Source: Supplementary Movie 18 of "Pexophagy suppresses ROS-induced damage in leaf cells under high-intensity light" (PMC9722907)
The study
The authors expose wild-type Arabidopsis thaliana and autophagy-deficient (atg) mutants to different light intensities and examine what happens to peroxisomes in leaf cells, using confocal and electron microscopy.

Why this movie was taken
It belongs to a set on vacuoles isolated from leaf cells after high-intensity light (1000 μmol m−2 s−1, blue and red LED; 5 h in the related figure). The plants express RFP-PTS1, a peroxisome-targeted red fluorescent protein (magenta), and Venus-VAM3, a vacuolar membrane marker (green). The large round body is most likely the isolated vacuole. The genotype is probably wild type, but the available caption does not say so; the marker pair is also inferred from the text. It is a single-panel confocal time-lapse with a printed clock, read as min:s, from 00:00 to 02:25. The scale bar length is not given. White arrows were added by the authors; their meaning is not stated for this movie.

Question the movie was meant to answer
How are the peroxisome marker and the vacuolar membrane arranged relative to each other in an isolated vacuole, and does this change over time?

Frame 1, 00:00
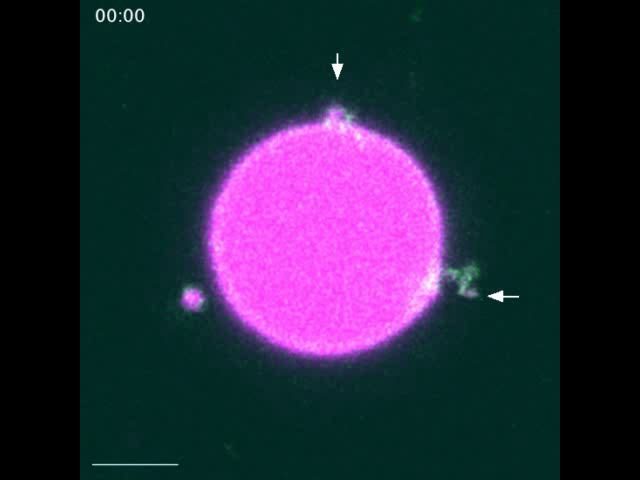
This is probably a leaf-cell vacuole freed from its cytoplasm: an acidic, hydrolase-rich compartment bounded by the tonoplast, which Venus-VAM3, a vacuolar SNARE, labels. Peroxisomes import RFP-PTS1 into their matrix. In leaves they carry out photorespiration and break down hydrogen peroxide, and strong light can damage them. In yeast, vacuoles receive worn peroxisomes either in autophagosomes or by direct engulfment at the vacuolar membrane (PMC3986517); in Arabidopsis under strong light, direct engulfment through tonoplast invaginations has been shown for chloroplasts (PMC10156165). The experiment asks how peroxisome material sits against that membrane, inside or outside, and whether the arrangement changes.

The vacuole is round and seems intact, and its lumen is filled with diffuse RFP signal without resolvable peroxisomes. RFP resists lysosomal proteolysis (PMC9385206), so this may reflect matrix protein from peroxisomes digested earlier, although mistargeted RFP or anthocyanin could contribute. Another isolated vacuole in this set (Supplementary Movie 19) has a dark lumen with discrete RFP bodies, so a filled lumen is not universal. Here most of the lumen sits at the display ceiling, which would hide any inner body. Venus-VAM3 is stronger along parts of the tonoplast, notably beside the two arrowed sites. At one, an RFP-positive body sits against the membrane with Venus beside it; at the other, a Venus-rich membrane tangle carrying a little RFP projects outward. A separate small body has an RFP core with Venus at its edge, possibly a peroxisome wrapped in vacuolar membrane or a small vacuole fragment. One optical section cannot separate capture from remnants of isolation.

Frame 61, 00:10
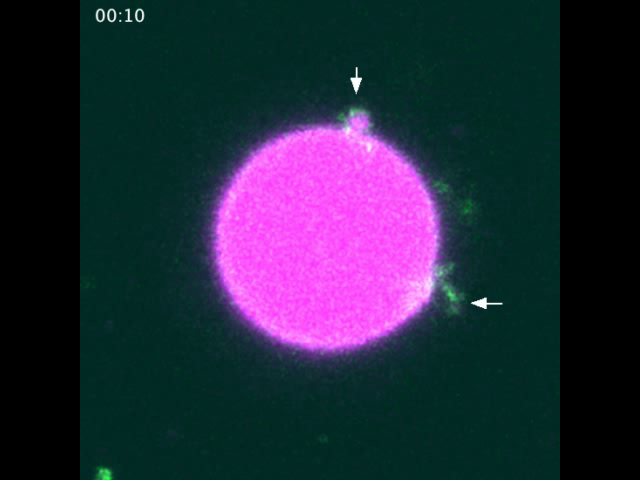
The body at the upper arrowed site is not simply resting against the tonoplast. Vacuolar membrane wraps most of it: by 00:05 its round RFP core has a Venus-VAM3 rim even on the side facing away from the vacuole. At 00:10 it is still outside the main lumen, joined to the tonoplast at a Venus-rich contact, so no uptake is visible. This fits a peroxisome held in a tonoplast extension, an arrangement expected in microautophagy. A small bleb of vacuole filled with RFP-containing sap would look similar, and at 00:05 the core is as bright as the lumen can be displayed.

The body also moves about 10° around the vacuole toward the lower site between 00:00 and 00:05, and its contact follows, so the attachment is not fixed in place. The rim probably became clear because the body turned or entered the focal plane: the vacuole's section narrows by nearly 5% in the same 5 s, so the plane itself probably shifted, and building a membrane cup that fast is less likely. The other Venus-rich tangle refolds but stays attached, and little RFP now shows in it, suggesting flexible membrane moving through the section. The separate small body has left the plane, so its fate is unknown. The lumen's RFP stays diffuse and the tonoplast stays closed, with no sign of rupture.

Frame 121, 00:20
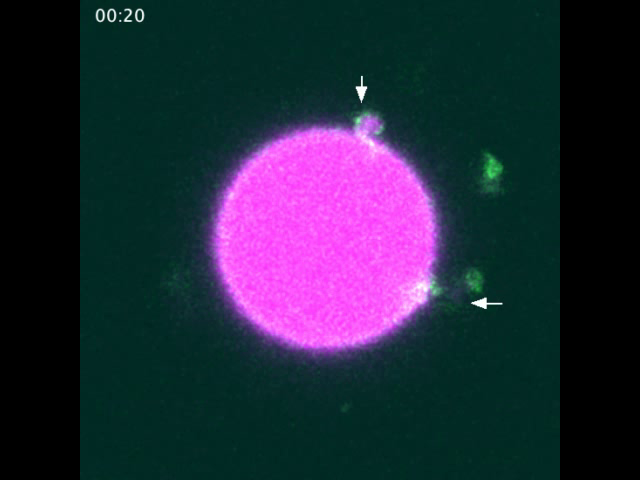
The wrapped body stays tethered to the vacuole rather than being taken up. Venus-VAM3 now lines both flanks of its RFP core, and the body moves another 5° or so around the boundary toward the lower site without sinking into the lumen, its Venus-rich contact staying beneath it. A rim that persists while the body moves supports a real membrane wrap, although it is patchy and one section cannot show that it is closed. The core is dimmer than at 00:05, when it matched the lumen, and partly recovers by 00:20, so its brightness probably follows focus. It therefore cannot tell a peroxisome from an open bleb sharing the lumen's sap.

At the other site, the membrane tangle loosens between 00:15 and 00:20: one Venus-positive piece remains on the tonoplast and another lies farther out. A faint strand may still join them, so detachment is uncertain. A separate Venus-rich fragment enters the plane and drifts away, probably membrane debris from isolation. Neither outer piece has a clear RFP core, so Venus-positive membrane does not always carry peroxisome marker.

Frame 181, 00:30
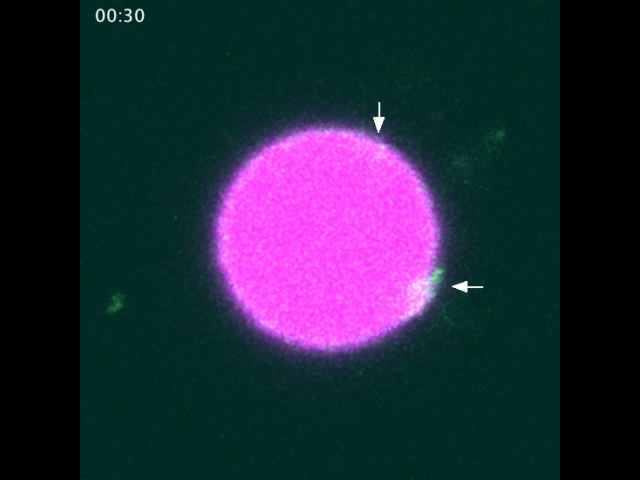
The wrapped body leaves the optical section between 00:20 and 00:25, but nothing shows the vacuole taking it up. At 00:25 only a trace of Venus-VAM3 marks where it sat, and by 00:30 the tonoplast there is smooth, with no invagination or Venus-rimmed body in the lumen. The body probably swung above or below the plane on its tether, or broke free. Rapid engulfment is less likely, although the lumenal RFP, still at the display ceiling, could mask a small body.

The Venus-rich patches at both sites outlast the material outside them, so they seem to belong to the tonoplast, perhaps as folded membrane or a VAM3-enriched domain. The upper patch is the body's former contact: it can still be followed as it fades and moves about 5° farther toward the lower site, so contact and patch are probably one structure even though the body is gone. The lower patch stays broad and reaches just inside the vacuole's edge, where membrane may fold inward or tilt through the section. There the outer piece disappears, and by 00:30 a Venus-rich flap lies against the tonoplast, without an RFP core. The vacuole keeps its size and lumenal RFP, so it remains sealed.

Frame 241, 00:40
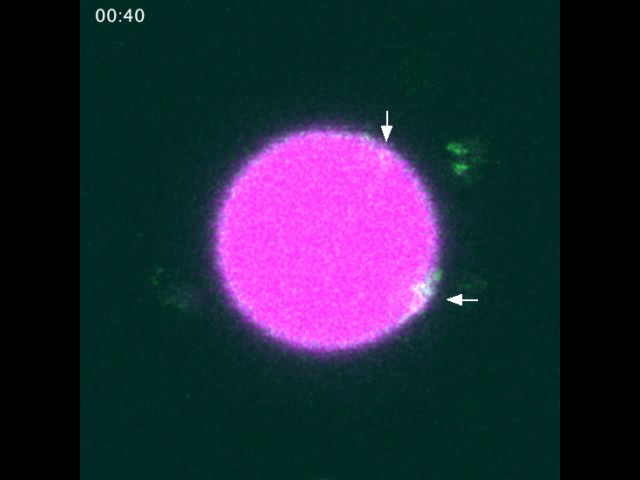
The lower Venus-VAM3 patch stays in place on the vacuole while the upper one fades and remains only slightly nearer the lower site than at 00:30. Their persistence strengthens the view that they belong to the tonoplast rather than to passing debris, but only the lower one looks anchored. At the lower site, the patch tightens into a brighter spot by 00:40, still reaching just inside the edge, while the small outer flap shrinks at 00:35 and shows again at 00:40, probably by tilting through the section. At the upper site, a faint Venus spot sits just beneath the tonoplast, but the wrapped body does not return.

Both spots could be inward membrane folds, perhaps holding peroxisome material. Their overlap with RFP cannot show that, because RFP fills the lumen around them at the display ceiling, and neither has a resolved core or closed rim. Free Venus-positive fragments without clear RFP drift nearby, probably membrane shed during isolation. The vacuole remains sealed, and no uptake is visible.

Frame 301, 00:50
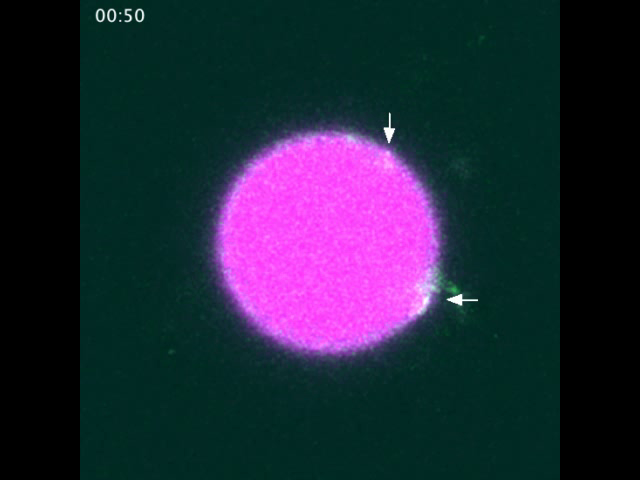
The vacuole keeps remodelling, or turning, the membrane at its lower site without visibly taking anything in. The Venus-VAM3 patch, compact and just inside the edge at 00:40, is drawn out along the tonoplast by 00:50, with its brightest part now nearly flush with the boundary. This weakens the idea of a deep inward fold and fits a shallow fold or membrane stack seen at a changing angle, although weaker signal still reaches inward. The outer flap lengthens into a loose tail by 00:50, with no RFP core, so it is probably flexible membrane still anchored there rather than a captured peroxisome.

At the upper site, the faint spot beneath the tonoplast persists while free fragments come and go, which suggests it is attached to the vacuole. It could be membrane-bound peroxisome material, but lumenal RFP hides any distinct cargo. The wrapped body has not reappeared, and the vacuole stays sealed.

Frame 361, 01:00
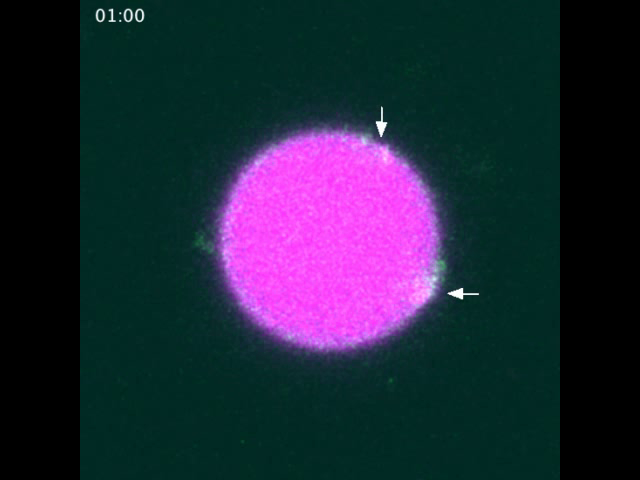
The outer membrane at the lower site folds back against the vacuole while staying outside it. The loose Venus-VAM3 tail of 00:50 is gathered beside the tonoplast by 00:55, and only a small knob without an RFP core hugs the boundary at 01:00. A tethered flap swinging in the medium would do this; fine streaks at 00:55 probably reflect movement during the scan, not stacked membranes. The patch just inside the edge spreads and dims, which fits a fold tilting through the section rather than a cup closing around cargo. The tonoplast stays slightly flattened and angular here, perhaps because attached membrane stiffens it or pulls on it.

At the upper site, the spot beneath the tonoplast becomes more distinct and extends slightly inward. This modestly supports an attached inward fold or lumenal body. Just inside the boundary, where the lumen is less saturated, RFP now stands slightly above its surroundings at both sites; that hints at concentrated marker, but no closed rim or resolved core shows. A second, Venus-rich knob sits on the tonoplast beside the upper spot, on the side away from the lower site. A free Venus-positive fragment appears near the opposite side without evident RFP cargo. The vacuole remains sealed, and no uptake is visible.

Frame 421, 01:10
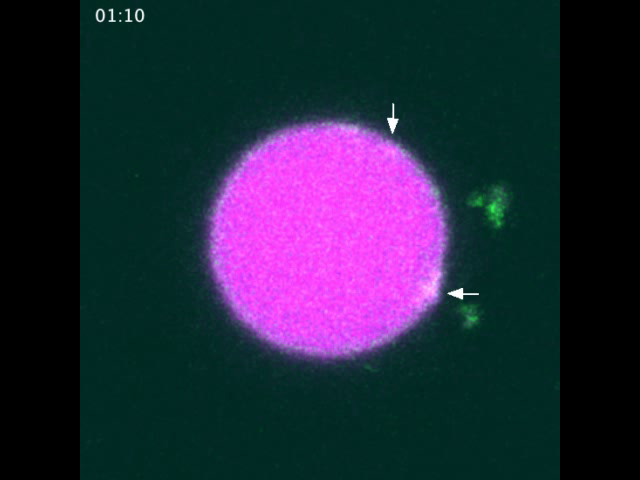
The section through the vacuole widens by about 8% between 01:05 and 01:10. This more likely reflects vertical drift bringing a plane nearer its equator into focus than osmotic swelling, since a sphere would have to gain about a quarter of its volume within 5 s. The features at the tonoplast change with it: the upper spot, still clear at 01:05, fades almost completely by 01:10, and the outer knob at the lower site disappears. Neither loss therefore shows digestion, uptake or detachment.

At the lower site, the patch persists as a narrower spot just inside the boundary, and the tonoplast still bends there, with a slight shallow dent. Its survival across planes suggests a feature with some depth, such as a membrane fold or attached body, though no closed rim or RFP core is resolved.

Venus-VAM3-rich clumps appear outside by 01:05 and shift or refold by 01:10. They carry no clear RFP core, so they are probably loose vacuolar membrane. The lumen keeps its RFP, so the vacuole remains sealed.

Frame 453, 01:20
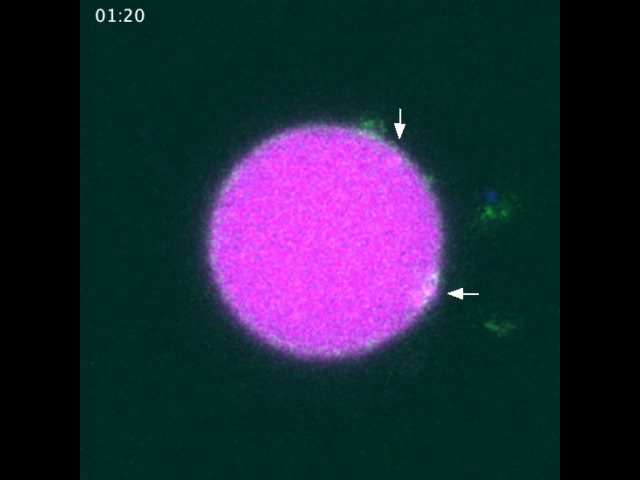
The vacuole keeps membrane-rich structures just inside its boundary at both arrowed sites, still with no visible uptake. A faint, pale spot is visible again beneath the upper tonoplast by 01:15 and remains at 01:20, supporting the earlier view that it left focus rather than being digested. It lies about 5–10° nearer the lower site than at 01:05, so either the spot has slid on along the membrane or the new plane shows another part of it. At the lower site, the Venus-VAM3 patch reaches obliquely inward at 01:15, then gathers closer to the boundary at 01:20, with uneven Venus along its outer side. RFP just inside the boundary is raised at both sites, which favours concentrated peroxisome marker there, although a tilting fold remains possible and no closed rim shows.

Outside, a small Venus-positive knob touches the lower tonoplast at 01:15 and is gone at 01:20, while a loose tuft stands on the tonoplast near the upper site. Neither has an RFP core, so these are probably flexible flaps or adhering fragments moving through the section, not peroxisomes being captured. Free membrane nearby also changes shape and drifts. The lumen's RFP has begun to fall below the display ceiling, probably by bleaching, while the vacuole's nearly constant width argues against continuing swelling or rupture.

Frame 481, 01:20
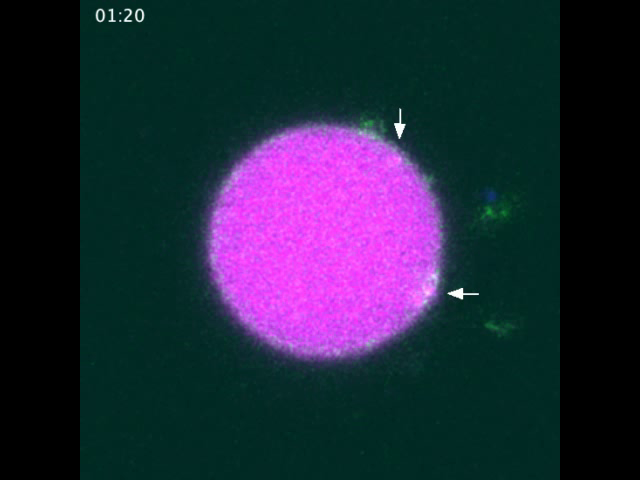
The vacuole shows no change here because no new time point was recorded: the clock stays at 01:20 and every structure keeps its place and form, including loose fragments that shifted between earlier time points. This stillness is a held image, so it cannot be taken as evidence that the membrane has become stable or that uptake has stopped.

The arrangement at 01:20 therefore stands as described. The tonoplast encloses a lumen filled with diffuse RFP, with a faint spot beneath the membrane at the upper site and a Venus-VAM3-rich patch just inside the boundary at the lower one. Whether either holds peroxisome material remains unresolved. Beside one free Venus-positive fragment lies a small body with a separate signal that the background does not identify; it could be chlorophyll in chloroplast debris, but that is a guess.

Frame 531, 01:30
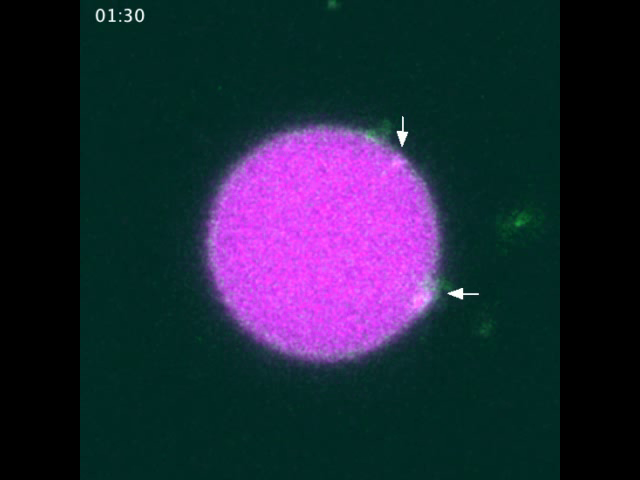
The vacuole keeps membrane-rich material on both faces of the tonoplast at the lower site, and the inner part now reads more like a discrete body. At 01:25 a bright Venus-VAM3 knob sits outside a sharpened corner of the tonoplast, while an elongated pale patch lies just inside. By 01:30 the knob has dimmed and spread outward, and the inner patch is rounder, with RFP and Venus overlapping and RFP raised above the rest of the inner boundary. The clearer look need not mean that a body is forming: the lumen's RFP has now dropped almost entirely below the display ceiling, so contrast hidden earlier is being unmasked. This strengthens the case for concentrated peroxisome marker held here, although no closed rim shows. The knob's return suggests a flap tethered here, perhaps pulling the tonoplast into its corner; nothing is seen crossing inward.

At the upper site, the pale spot stays beneath the tonoplast and becomes clearer, with a similar RFP excess, which favours a lasting attachment carrying marker of its own. The Venus-rich tuft beside it also stays in contact, so it is probably adhering membrane rather than passing debris. The vacuole's steady width and bright lumenal RFP indicate that it remains sealed.

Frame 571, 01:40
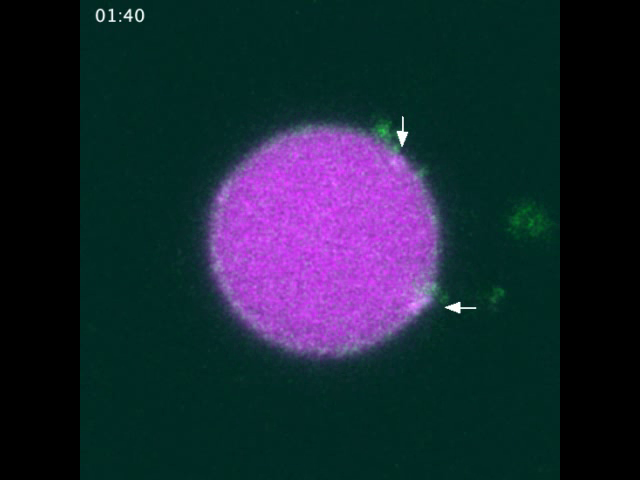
The lower site now looks more like two neighbouring components than one folded patch. At 01:35 a spot richer in RFP than the lumen lies just inside the tonoplast, with a compact Venus-VAM3 mass on its outer side. By 01:40 the spot is paler and drawn out along the boundary, and the Venus has loosened. The RFP and Venus maxima lie about 7° apart along the tonoplast at both time points. An RFP excess beside, rather than wholly within, the Venus signal modestly favours concentrated peroxisome matrix held at the membrane. It does not show enclosure, since no Venus rim surrounds the spot, and its later spread fits tilting.

At the upper site, the inner spot fades at 01:35 and returns at 01:40, so it is probably attached and passing through focus. Outside it, the Venus-rich tuft projects farther but stays in contact, without an RFP core.

The lumen's RFP dims by about 18% from 01:30 to 01:40 while the vacuole keeps its width to within about 2%. The Venus channel in the lumen hardly changes, so a focus shift is less likely than bleaching or a change confined to RFP imaging. With no evident RFP outside, rupture is unlikely, although a slow leak could be diluted unseen.

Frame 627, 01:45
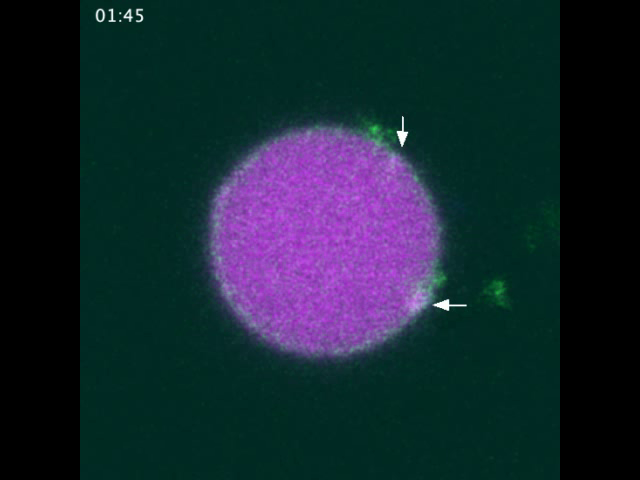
The material at the vacuole's lower site behaves as a distinct body held just inside the tonoplast. The streak of 01:40 has rounded up by 01:45, and the body stands out more as the lumen's RFP dims, so its signal is not simply lumenal RFP showing through. RFP and Venus-VAM3 overlap in it, with a looser Venus mass along its outer side. This fits peroxisome material associated with vacuolar membrane, but a fold seen face-on remains possible because no closed rim or separate core is resolved.

At the upper site, the inner spot becomes fainter and more diffuse, while the outer tuft flattens along the tonoplast without bringing in RFP, probably flexible membrane settling against it.

The lumen loses a further 16% of its RFP signal in these 5 s, the steepest step so far, although the vacuole's width and Venus rim hold. A change of focus would not spare the Venus channel, so bleaching or a fluctuation in RFP imaging is probable. Another RFP-filled isolated vacuole in this set (Supplementary Movie 21) also fades strongly as it is scanned. No RFP visibly accumulates outside, although a slow leak cannot be excluded.

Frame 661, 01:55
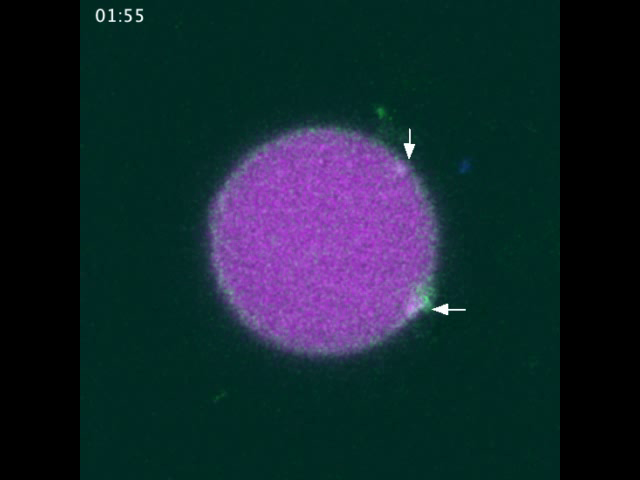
The vacuole holds its lower body just inside the tonoplast, and at 01:50 that body comes closest yet to looking membrane-bound: a small oval with an RFP-rich centre and a paler edge where Venus-VAM3 overlaps. This strengthens the case for peroxisome material wrapped in vacuolar membrane, as expected of an autophagic body. By 01:55 the edge blurs and Venus gathers on the body's outer side, so the rim is seen only once and a curled fold could still mimic it.

At the upper site, the outer tuft swings up into a hollow-looking loop with hardly any RFP at 01:50, so it was not settling onto the tonoplast as I suggested. By 01:55 only a small Venus piece remains in view, standing off the membrane; it either broke away or stays tethered out of focus. The inner spot meanwhile moves about 5–8° along the boundary toward the lower site and becomes more compact, while the lower body barely moves. Moving independently of the tuft, it is probably a separate structure that can slide beneath or within the tonoplast. No inward crossing is visible, and the vacuole keeps its width and lumenal RFP.

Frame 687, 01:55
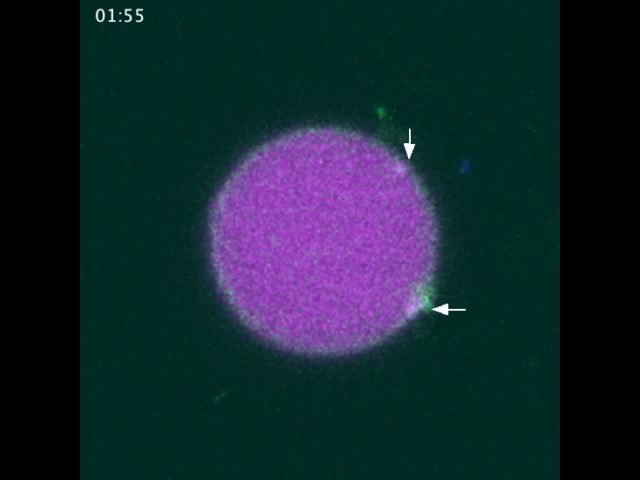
The vacuole shows no new behaviour, because this is the 01:55 time point held on screen: the clock does not advance, and even the free membrane fragments, which normally shift within 5 s, stay fixed. The stillness therefore says nothing about whether the membrane has settled or uptake has stopped.

The held view does show how the two markers are arranged. At the lower site, a pale body with overlapping RFP and Venus-VAM3 lies just inside the tonoplast, and Venus-rich membrane caps its outer side without enclosing it. At the upper site, a compact spot sits beneath the membrane. Outside it, faint Venus haze lies between the tonoplast and the small piece standing off it, which slightly favours an out-of-focus tether over a clean break. Peroxisome material held at the vacuole's inner face remains plausible at both sites, but neither has a closed rim here.

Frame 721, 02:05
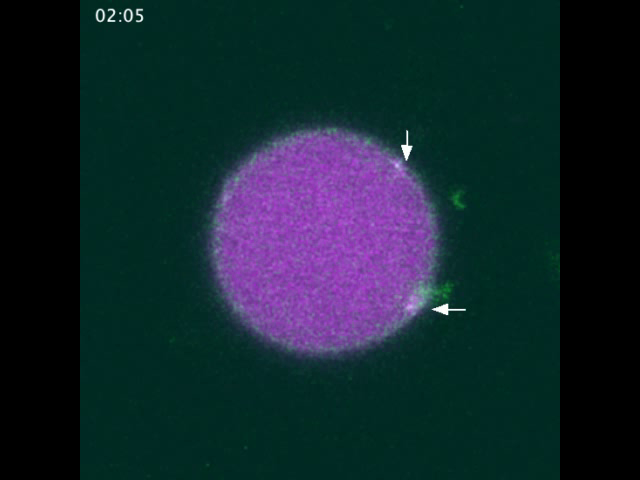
The vacuole keeps its two inner bodies while the membrane outside them rearranges, which suggests that inner and outer material are separate. At the lower site, the outer Venus-VAM3 mass curls into a small, RFP-poor loop at 02:00, then stretches into the medium by 02:05, still attached at its base. The inner body, with overlapping RFP and Venus, does not follow it out, so a single fold swinging through the section is less likely. Peroxisome material held inside the tonoplast fits better, though no closed rim is visible.

At the upper site, the inner spot moves about 5° toward the lower site and reaches slightly inward at 02:00, then swings back by at least as much at 02:05, when it is compact, brighter and nearly flush with the tonoplast. This back-and-forth favours a body wobbling on an attachment over one gliding steadily. The piece outside it is gone by 02:00, and the nearby haze clears by 02:05, weakening the tether I favoured. A curved Venus fragment then appears farther off, but cannot be matched to that piece. The vacuole keeps its width and RFP-filled lumen; no uptake is visible.

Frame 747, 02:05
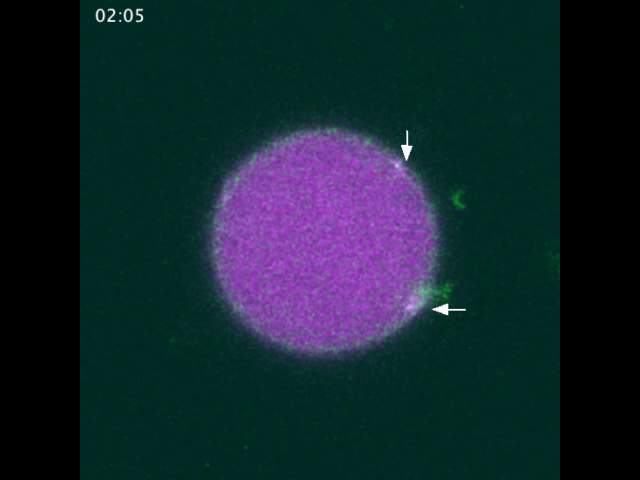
The vacuole shows no new behaviour, because this is still the 02:05 time point: the clock does not advance, and the curved free Venus-VAM3 fragment and the stretched outer flap, both of which move freely in the medium, stay exactly in place. The stillness says nothing about whether the membrane has settled or uptake has stopped.

The held view does offer a useful comparison. On the side of the vacuole away from both arrowed sites, the tonoplast carries a faint pale streak where RFP and Venus overlap, beside a small Venus-rich spot. It is weaker and more spread out than the arrowed bodies, and probably reflects tilted or slightly folded tonoplast over the RFP-filled lumen, though a third, fainter remnant is possible. Overlap at the boundary is therefore not enough to identify peroxisome material. The case for the lower body rests more on its compact form, its brightness above the lumen and its persistence while the outer membrane moves.

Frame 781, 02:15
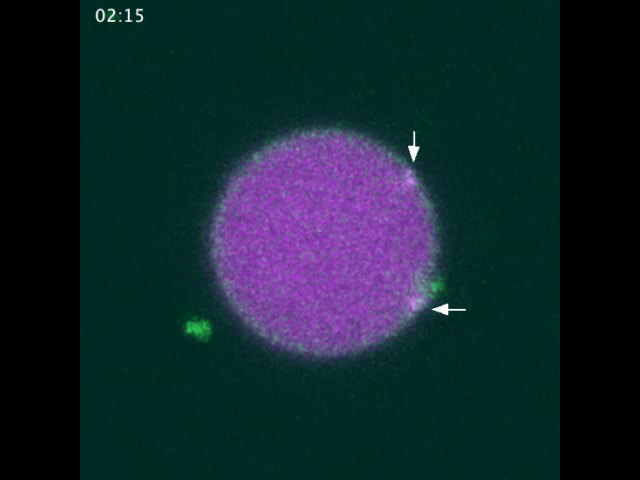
The vacuole's upper body shifts along the inside of the tonoplast without crossing it. Between 02:05 and 02:10 the spot travels about 9° around the boundary toward the lower site, then stays there, looser at 02:10 and compact and pale again at 02:15. This takes it back close to where it lay at 02:00, so the step is largely a wobble on top of the longer drift that has carried the upper site in this direction since the start. The lower body barely moves, so in-plane rotation of the whole vacuole cannot explain it. Swinging on an attachment fits, as would lateral sliding in or just beneath a fluid tonoplast; a neighbouring structure entering focus is less likely for a repeated movement. RFP and Venus-VAM3 still overlap in it, with no closed rim.

At the lower site, the outer Venus-rich flap draws back to a small knob against the tonoplast, without an RFP core. The inner body brightens at 02:10 and is narrower at 02:15, but keeps its place, again behaving independently of the flap. A free Venus-rich fragment with little RFP comes into focus nearby, probably shed membrane. The vacuole remains sealed.

